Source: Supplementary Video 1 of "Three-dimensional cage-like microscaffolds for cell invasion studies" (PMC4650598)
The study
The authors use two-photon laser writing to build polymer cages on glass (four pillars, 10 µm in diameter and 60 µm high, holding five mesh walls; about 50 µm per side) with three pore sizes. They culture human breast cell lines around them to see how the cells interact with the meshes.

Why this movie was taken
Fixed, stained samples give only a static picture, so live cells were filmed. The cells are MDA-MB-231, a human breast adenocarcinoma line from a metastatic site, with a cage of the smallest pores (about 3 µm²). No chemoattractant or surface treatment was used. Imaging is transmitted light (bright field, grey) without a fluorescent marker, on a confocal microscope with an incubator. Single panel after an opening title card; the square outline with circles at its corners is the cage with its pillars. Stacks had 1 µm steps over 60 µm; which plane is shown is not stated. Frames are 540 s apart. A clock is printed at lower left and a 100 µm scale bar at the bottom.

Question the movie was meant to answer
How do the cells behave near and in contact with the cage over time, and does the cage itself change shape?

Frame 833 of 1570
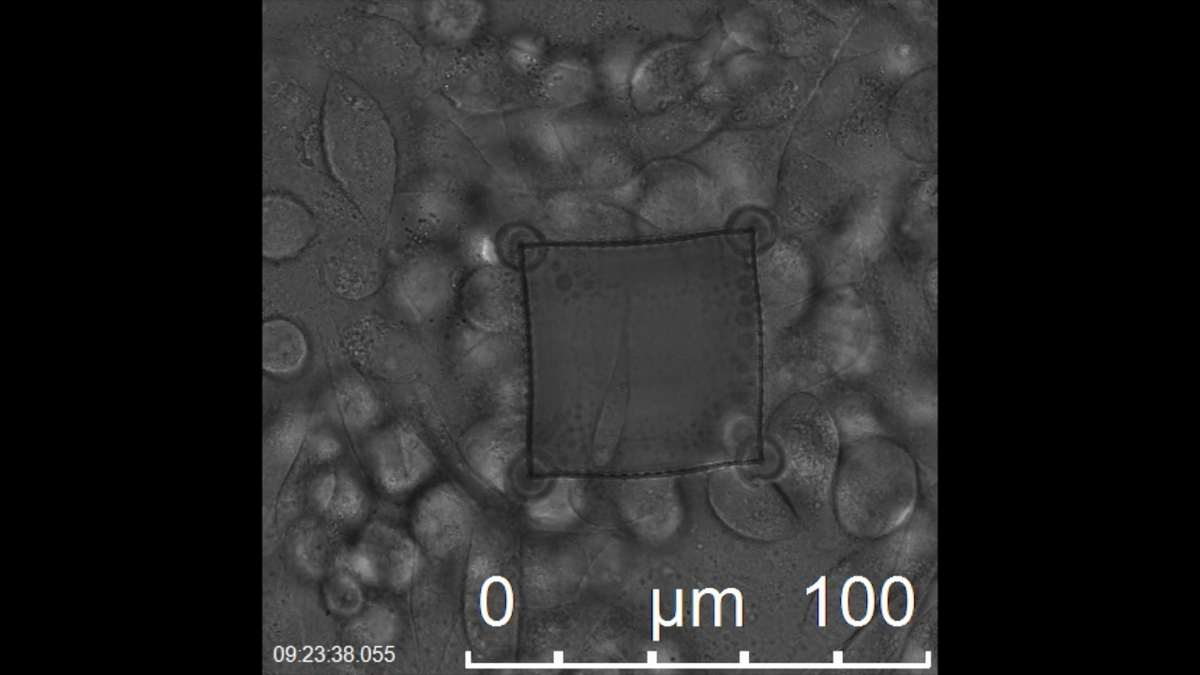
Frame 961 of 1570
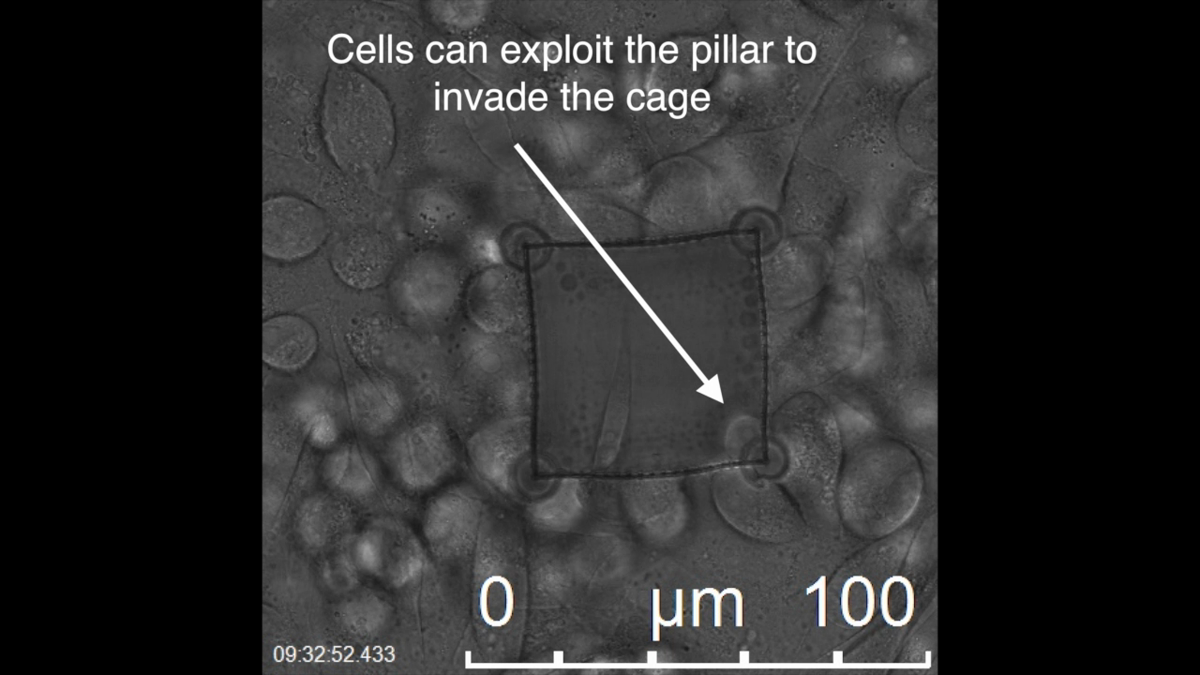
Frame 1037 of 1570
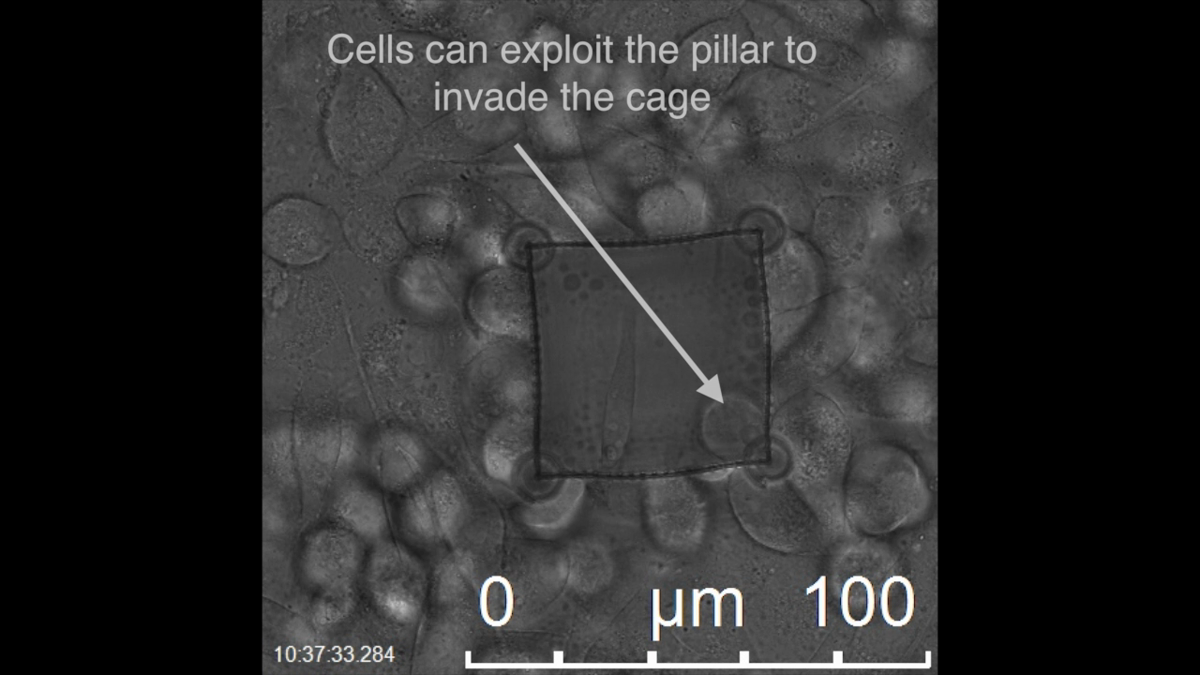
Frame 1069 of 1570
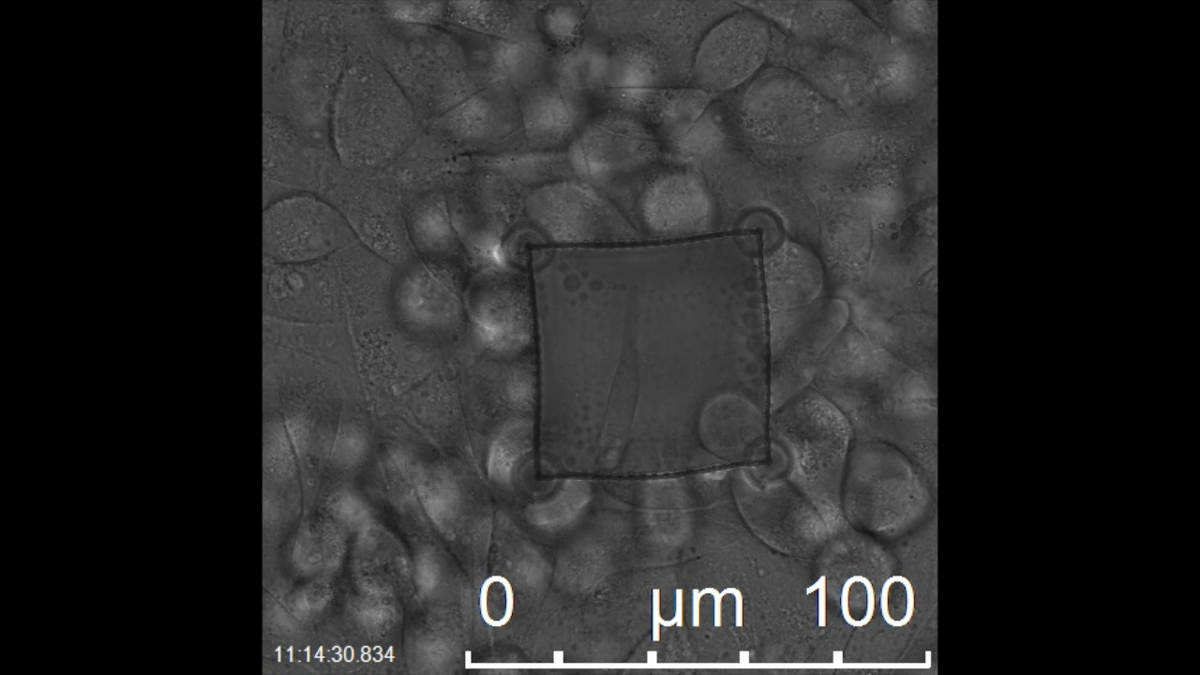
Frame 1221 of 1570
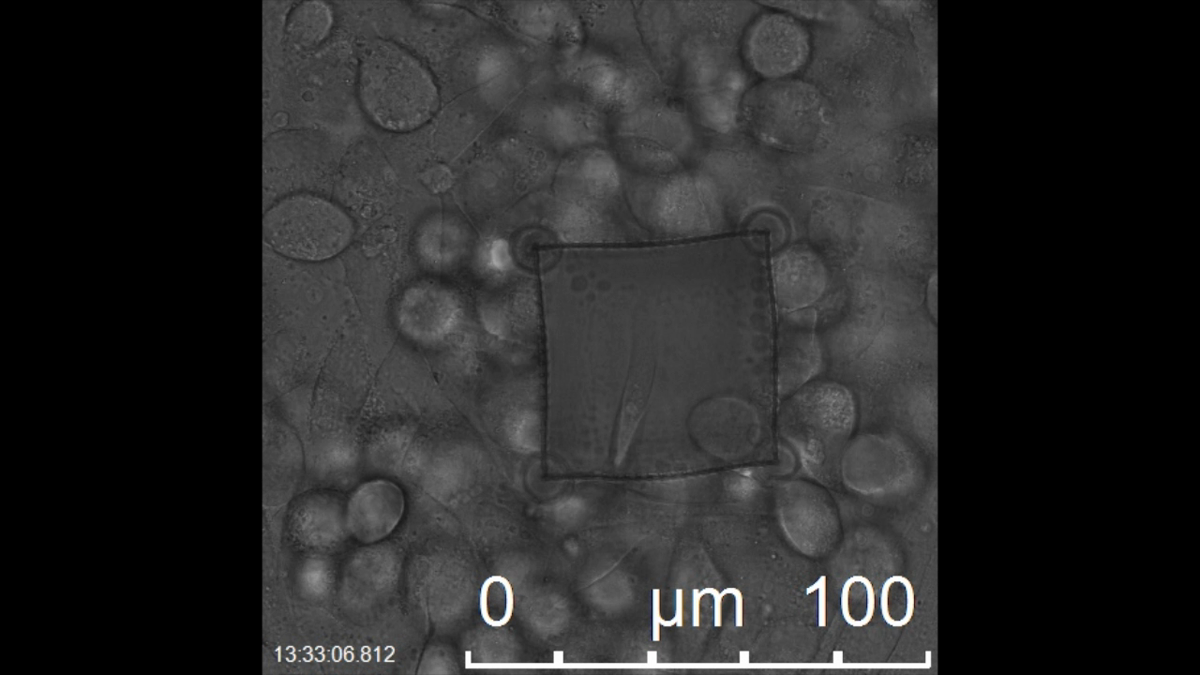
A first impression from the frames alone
The corner lobe enlarges in one step, then keeps the added size for hours. Seen: the lobe is about 9 µm wide at 10:19, about 13 µm at 10:28 and about the same at 10:37. It later stays near 14-16 µm and never shrinks back. Established knowledge: ordinary blebs usually retract within minutes, so a smooth bulge lasting hours is not a typical bleb. Inference: contraction outside could have forced cytoplasm through an opening in one pulse, or a stiff organelle could have cleared a constriction. The rim also sharpens at the jump, so a height or focus change is a serious alternative.

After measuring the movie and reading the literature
Bulge's sudden swelling is mostly focus and shift
A bulge of a breast cancer cell inside a micro-cage seems to swell suddenly in one nine-minute interval, but the measurements fit a bulge of nearly unchanged size that moved about 3 µm and came into focus.

One breast cancer cell lobe, in one movie, lies just inside a cage wall beside a pillar. It creeps forward for about two hours and then, between clock 10:19 and 10:28, its bright rim jumps outward by 3-4 µm and stays there. The jump in the picture is real: it is one sampling interval, the cage and the neighbouring cells continue unchanged, and a dip in cage sharpness is gone within two frames.

The decisive question is whether the lobe became larger. The test that the claim needs, stack volume, cannot be run on this file. The nearest substitute came out against it. In transmitted light a clear sphere out of focus shows a shrunken bright ring inside a dark one. Before the jump the lobe shows exactly such a pair, 4 µm apart; afterwards they are 2.2 µm apart. Fitting both as circles with a common centre, under 24 settings, gives a bright radius 2.05 µm larger but a dark radius unchanged (+0.11 µm, range -0.8 to +0.6), with the centre moved by 2.9 µm. The same fit finds larger dark radii for larger synthetic spheres. A lobe of nearly constant size that shifted and came into focus explains this. I had first read the outward move of both fringes from a fixed point as growth; that was wrong, because a shift does the same.

The case is not closed. On focusing, simulation expects the dark fringe to contract by about 0.3-0.7 µm, so a radius gain of up to about 1 µm remains possible. The lower and right edges are hidden, the exact step frame is spoiled by the arrow overlay, and transmission optics are assumed.

The later course is that of a cell entering: an oval apart from the wall, then spreading to about 19 µm with granular material after 15:24. In the second movie one bulge also changes outline in one interval, but its focus changes too and its edge reading is noisy, so it does not support enlargement.

Contraction pulse and organelle release are untested: no nucleus is seen, and my attempt to detect volume loss in neighbours failed its own control.

The source paper prints this lobe before and after in Fig 3D as pillar-assisted entry. Rounding of MDA-MB-231 cells after pores and long-lived large blebs are known. What remains is a caution: outlines in these movies cannot be read as size without the stacks.

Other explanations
1. Real but smaller enlargement as more of the cell comes through the opening, mixed with focus. FOR: both fringes move outward from a fixed point; model radius rises 0-1 µm; final lobe spreads as a cell; similar outline change in 1 Video 2 bulge. AGAINST: dark-fringe radius unchanged. About 30%.
2. Single contraction pulse or stiff organelle clearing a constriction, as the reader inferred. FOR: abruptness; smooth contents. AGAINST: enlargement itself not established; no nucleus seen; volume loss in a neighbour could not be tested (tracer failed on the lobe). About 7%, a subset of rival 1 in spirit.
3. Constant-volume flattening on glass or roof. FOR: height unknown. AGAINST: round outline, overt spreading only after 15:24; dark radius unchanged. About 5%.
4. Cell lying on the roof. AGAINST: growth starts beside the pillar inside the wall and respects both walls. About 2%.
5. Splice or stage refocus. AGAINST: clock advances 9:14; cage and neighbours continue; sharpness dip is transient. About 1%.

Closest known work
Nearest opened: PMC4650598 (source), which prints the same lobe before and after in Fig 3D; what is left as new is only that the visible change falls in about one interval and is largely a focus and position effect.
PMC7552489 (opened): MDA-MB-231 through 8-µm pores, nucleus and adjacent cytoplasm first, rounded cells afterwards; same line and rounding, but no timed step.
PMC4522647 (opened): large persistent blebs with a thin neck in confined melanoma cells; same smooth bulge, but labelled and under non-adhesive sheets.
PMC7480866 (opened): model of rear-squeezing through gaps; mechanism only.
PMC5896979 (opened): timed nuclear transit through constrictions with nuclear label.
PMC4328143, PMC13364714: abstracts in search results only.

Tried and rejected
My first reading (a true edge advance of 2-2.7 µm meaning enlargement) is withdrawn: it used a fixed origin and confused a sideways shift with growth; concentric fits removed it. My statement that the dark ring can only stay or move inward on focusing is also not general: with a wide condenser and large defocus it can move outward, though its simulated contrast is then close to zero, unlike the movie (-0.12 to -0.18). Contour tracing of the lobe and neighbours failed, so volume loss outside is untested. First concentric fit without limits let the bright radius fall to its lower bound before the step, so it was repeated with other limits. First registration failed at dark frame 1333. A static ring beside the pillar is present from frame 127 on and is not the lobe.

